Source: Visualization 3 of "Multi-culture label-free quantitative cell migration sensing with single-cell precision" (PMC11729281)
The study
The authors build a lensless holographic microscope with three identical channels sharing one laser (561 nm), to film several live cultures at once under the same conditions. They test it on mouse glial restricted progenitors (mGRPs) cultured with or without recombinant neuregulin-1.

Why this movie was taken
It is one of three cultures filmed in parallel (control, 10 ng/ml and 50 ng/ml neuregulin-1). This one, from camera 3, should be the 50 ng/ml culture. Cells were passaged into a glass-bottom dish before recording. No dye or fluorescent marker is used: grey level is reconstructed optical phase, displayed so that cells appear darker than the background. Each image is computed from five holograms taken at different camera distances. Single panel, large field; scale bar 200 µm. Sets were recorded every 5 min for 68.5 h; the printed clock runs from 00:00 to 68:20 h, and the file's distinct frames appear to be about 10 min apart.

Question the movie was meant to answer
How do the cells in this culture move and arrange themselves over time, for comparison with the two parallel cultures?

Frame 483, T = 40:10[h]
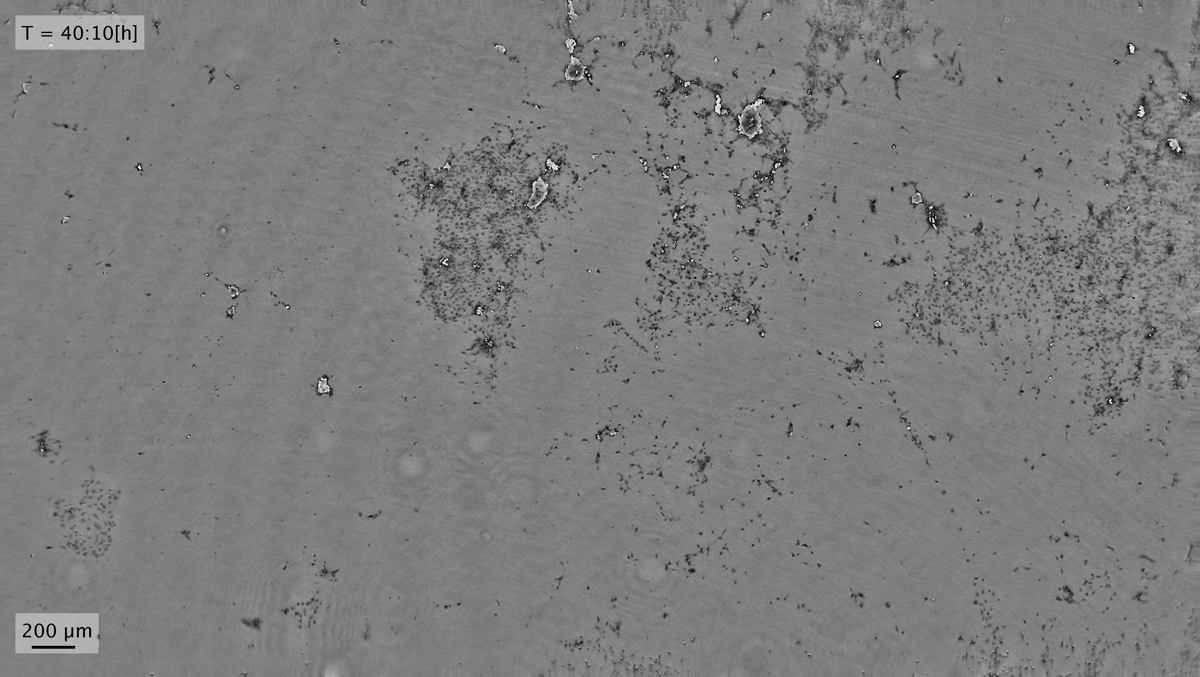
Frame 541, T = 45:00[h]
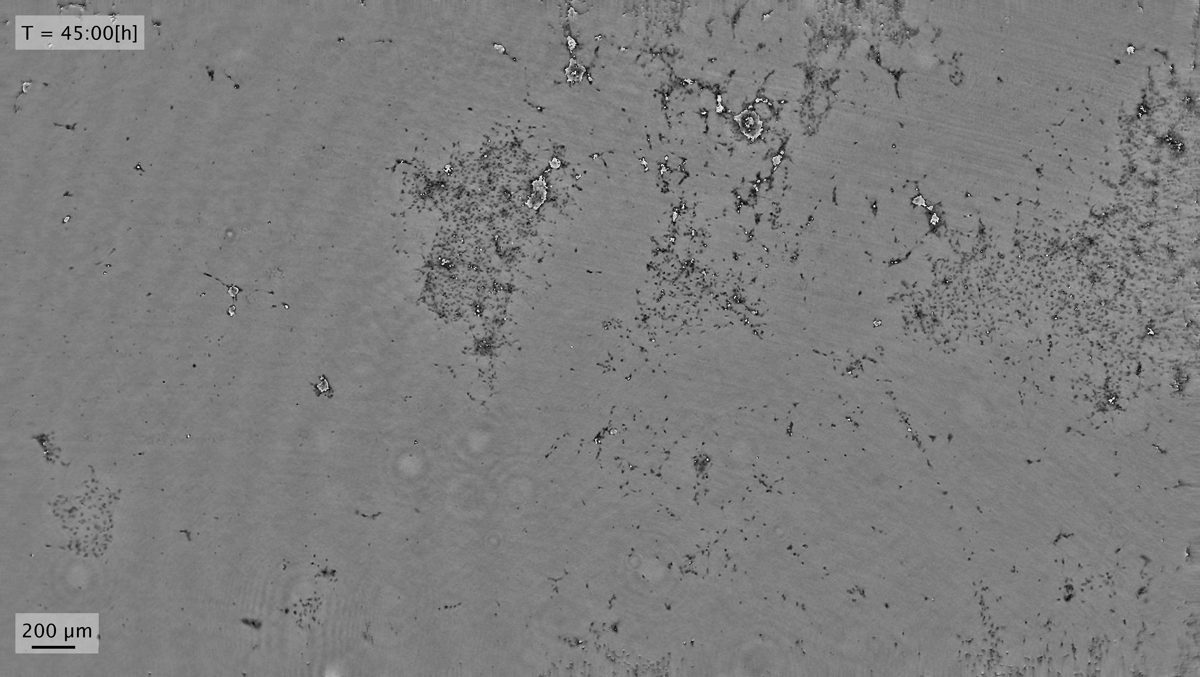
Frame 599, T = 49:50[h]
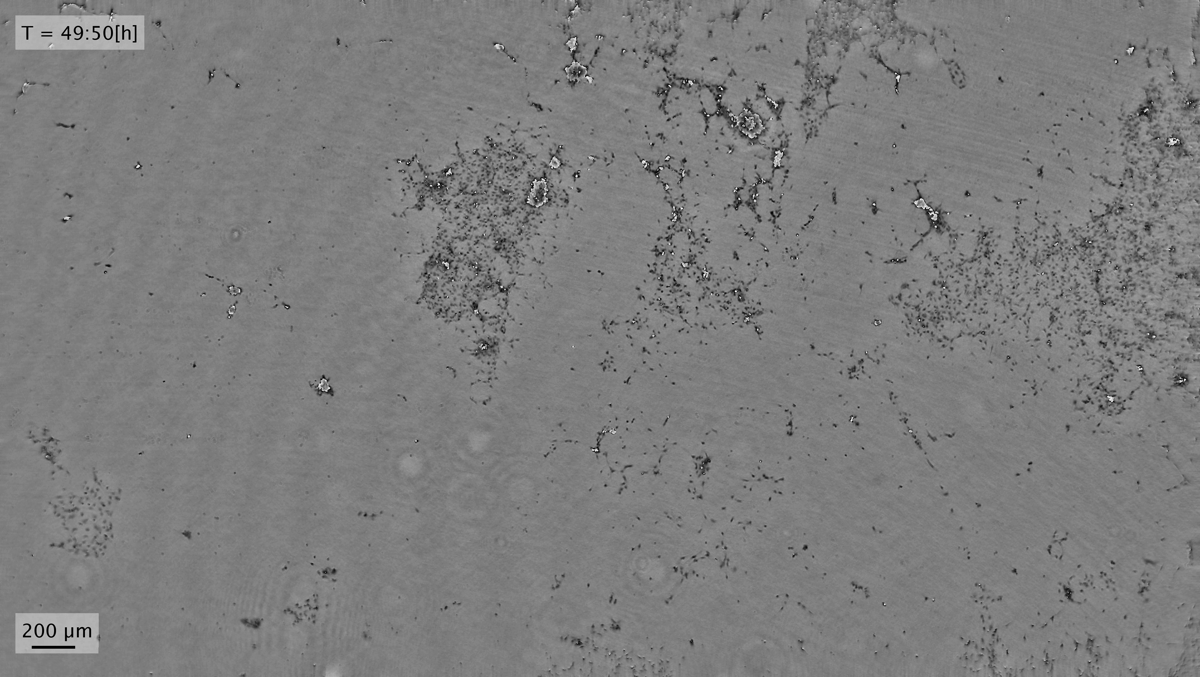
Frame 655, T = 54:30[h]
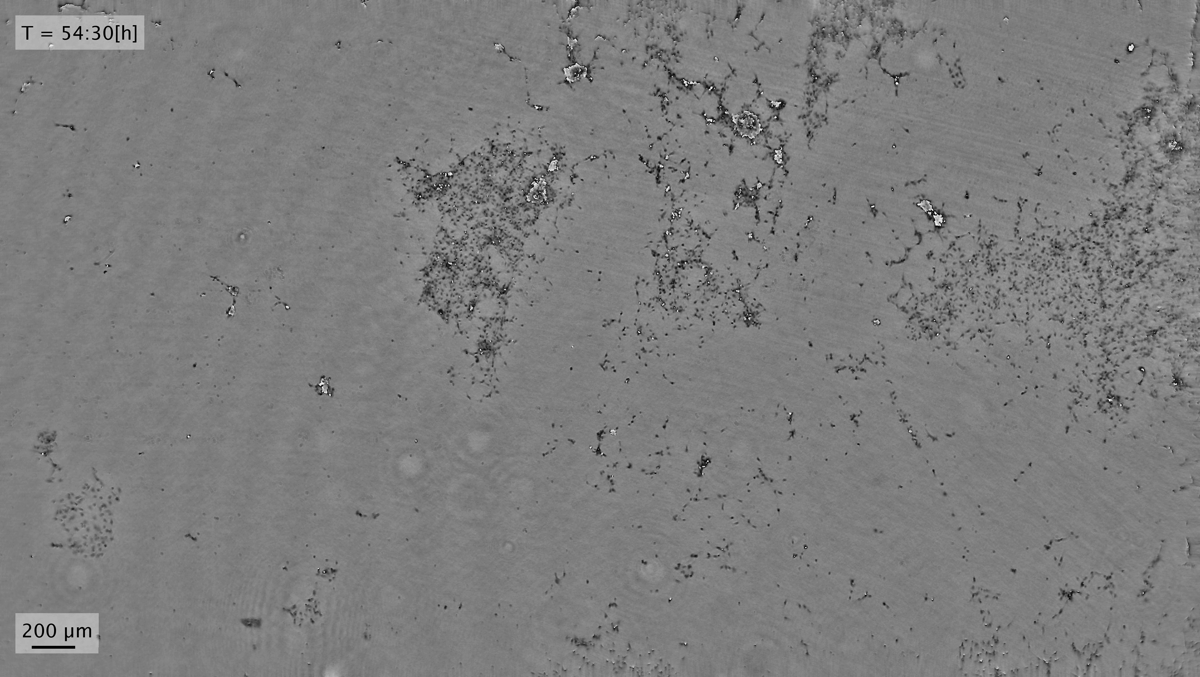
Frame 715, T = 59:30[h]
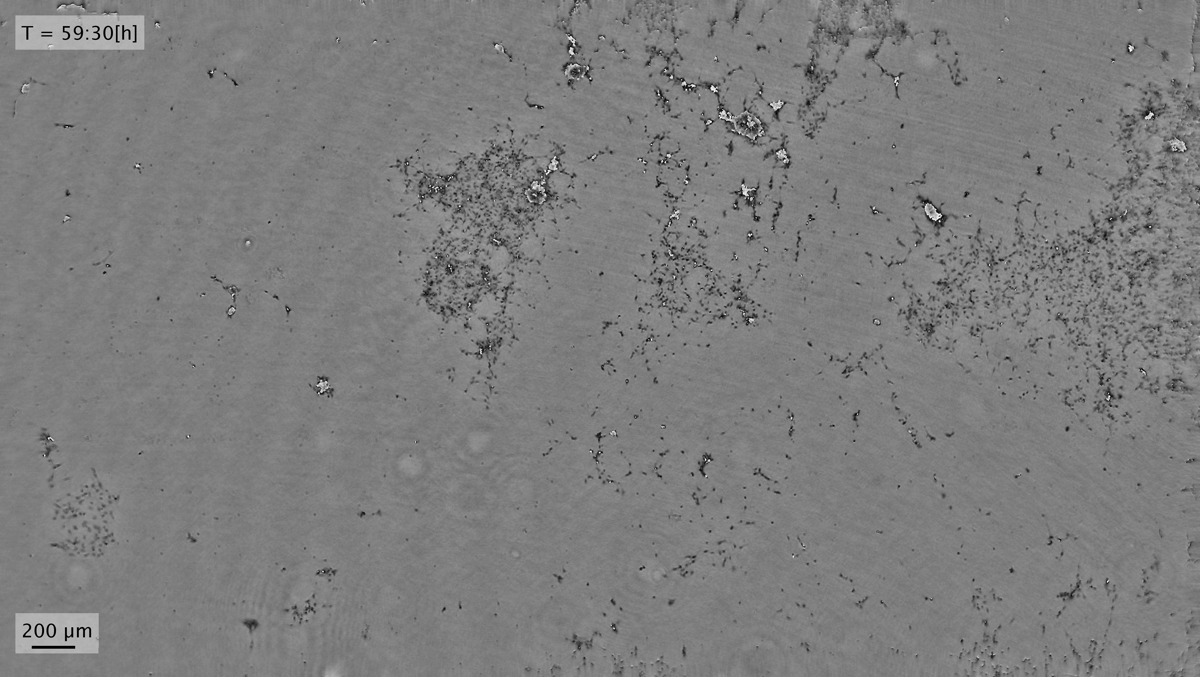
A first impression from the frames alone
Thick masses that had rounded smoothly turn ragged and grow arms in several places. The frames show smooth-edged masses up to about 40 h. The upper network mass then becomes scalloped and ragged by about 50 h, and the island aggregate by about 54 h. The closed-loop clump becomes star-like by about 59-64 h, and the oval near the far field roughens by 65 h. A cohesive droplet under constant tension should stay round, so this reversal needs a change of state. Inference: surface tension falls, outer cells regain grip and crawl out, or cells differentiate into process-bearing glia. The staggered onset argues against one focus jump, but slow focus drift remains possible.

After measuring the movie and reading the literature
Cell clumps look rougher late; only partly real
Late in a three-day film of mouse glial progenitor cells, only one of four named clumps (plus one extra small clump) gets a measurably more jagged displayed edge, so a shared switch from smooth to ragged is not shown, and whether any clump's physical surface roughened could not be tested.

First, the limits. The decisive test, the physical outline after phase unwrapping, could not be made: unwrapping the movie gave an outline in 2 of 69 frames for the upper mass and none of 57 for the island. No adhesion, tension or cell-type readout exists. The cause is therefore untested.

The claim was that thick masses which had rounded smoothly all turn ragged and grow arms after 40 h. By measurement this holds for one of the four named masses. The upper mass was already jagged at 31-36 h, kept losing elongation until 50-55 h, and then its displayed edge roughened (0.055 to 0.096 of radius; circularity 0.73 to 0.57). The trend is modest, because the edge was also rough at 35-40 h. One extra small mass on the left roughened at 55-65 h as its wrapped area shrank by about a third.

The other three named masses do not follow. The island aggregate has no outline trend from 40 to 68 h, although it looks mottled and more ragged by eye and its trace leaked in some frames. The loop clump was never smooth: it condenses from a ring of cells at 52-63 h, with strands already attached. Crossings of surrounding rings stay at about four to six, though some processes do lengthen. The oval, fused from two clumps, becomes rounder, while looking slightly rougher at the end.

The edge itself is a phase-wrap line. A wrap-free outer edge of the upper mass shows no roughening, but imposed ripples show that measure is weak, and the extra mass's outer edge roughens slightly. Focus is mostly steady: speck width is flat, but speck contrast falls.

By eye, both other films contain smooth masses that become ragged, from about 28-31 h, so the look is not specific to this dose; outlines there could not be measured reliably. Small dark objects elongate slightly late in both neuregulin films and little in control, yet long dark objects do not increase here.

The source paper, all six figures viewed, follows only single-cell speed. The nearest paper opened shows that clusters of crawling epithelial cells on laminin form through short-lived contacts (PMC3422298); it does not treat edge shape. The most likely account, by inference, is wrap-line display plus ordinary compaction and slow elongation. A shared change in surface tension or differentiation is not supported. Interest is low.

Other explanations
Real fall in surface tension or renewed grip, with cells crawling out (about 15%). For: 1 of 4 named masses plus one extra roughen, lengthening processes, similar look in both other films. Against: continued fusion and rounding, roughly flat strand counts, no shared onset. Untested: no tension or adhesion readout.
Pure display effect with smooth physical outlines (about 15%). For: a wrap-free outer edge of the upper mass shows no roughening after 36 h (rank correlation -0.14). Against: the positive control shows this measure is weak. A 15% imposed ripple lifted wrap hi 0.064 to 0.093 but outer hi only 0.075 to 0.083, a 5% ripple was not detected by either, and for the extra mass imposed ripples gave no consistent response.
Differentiation into process-bearing glia (about 5%). For: slow elongation. Against: no marker, and chains of cells cannot be told from processes at 4.65 um/px.
Focus drift (about 5%). For: speck contrast falls by about a quarter in this film only. Against: speck width flat, control object shows no late trend.

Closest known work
PMC3422298 (opened, passages): time-lapse of migrating MDCK epithelial cells on laminin; contacts last 4-10 h and aggregation depends on motility as well as adhesion; more substrate ligand shortens contacts and favours dispersal. Same: clusters of crawling cells on laminin are dynamic. Different: epithelial cells, short runs (15 h), aggregate size not edge shape, no smooth-to-ragged change in the passages read. Left as new: only a late, modest edge change in one named clump of glial progenitors. PMC11729281 (opened): source films, clump shape not analysed. Search abstracts only, not opened: PMC5691206 (aggregates spreading on adhesive substrates), PMC12442610 (tumour spheroid wetting after unjamming), PMC8616327 (glial progenitor transplantation).

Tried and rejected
Phase unwrapping: failed (2 of 69 and 0 of 57 frames; script stopped before the other two masses; ripple control returned nothing). Bright-threshold segmentation lost ring-shaped masses; used only for loop and oval. Island trace in a check and v1/v2 traces in a check leaked; their numbers are not used. First control coordinate missed the object, corrected in a check. A check returned no text; not used. Counting dark objects over 93 um found no increase (64 to 57; aspect>3 18 to 16), which goes against a strong culture-wide rise in long chains.

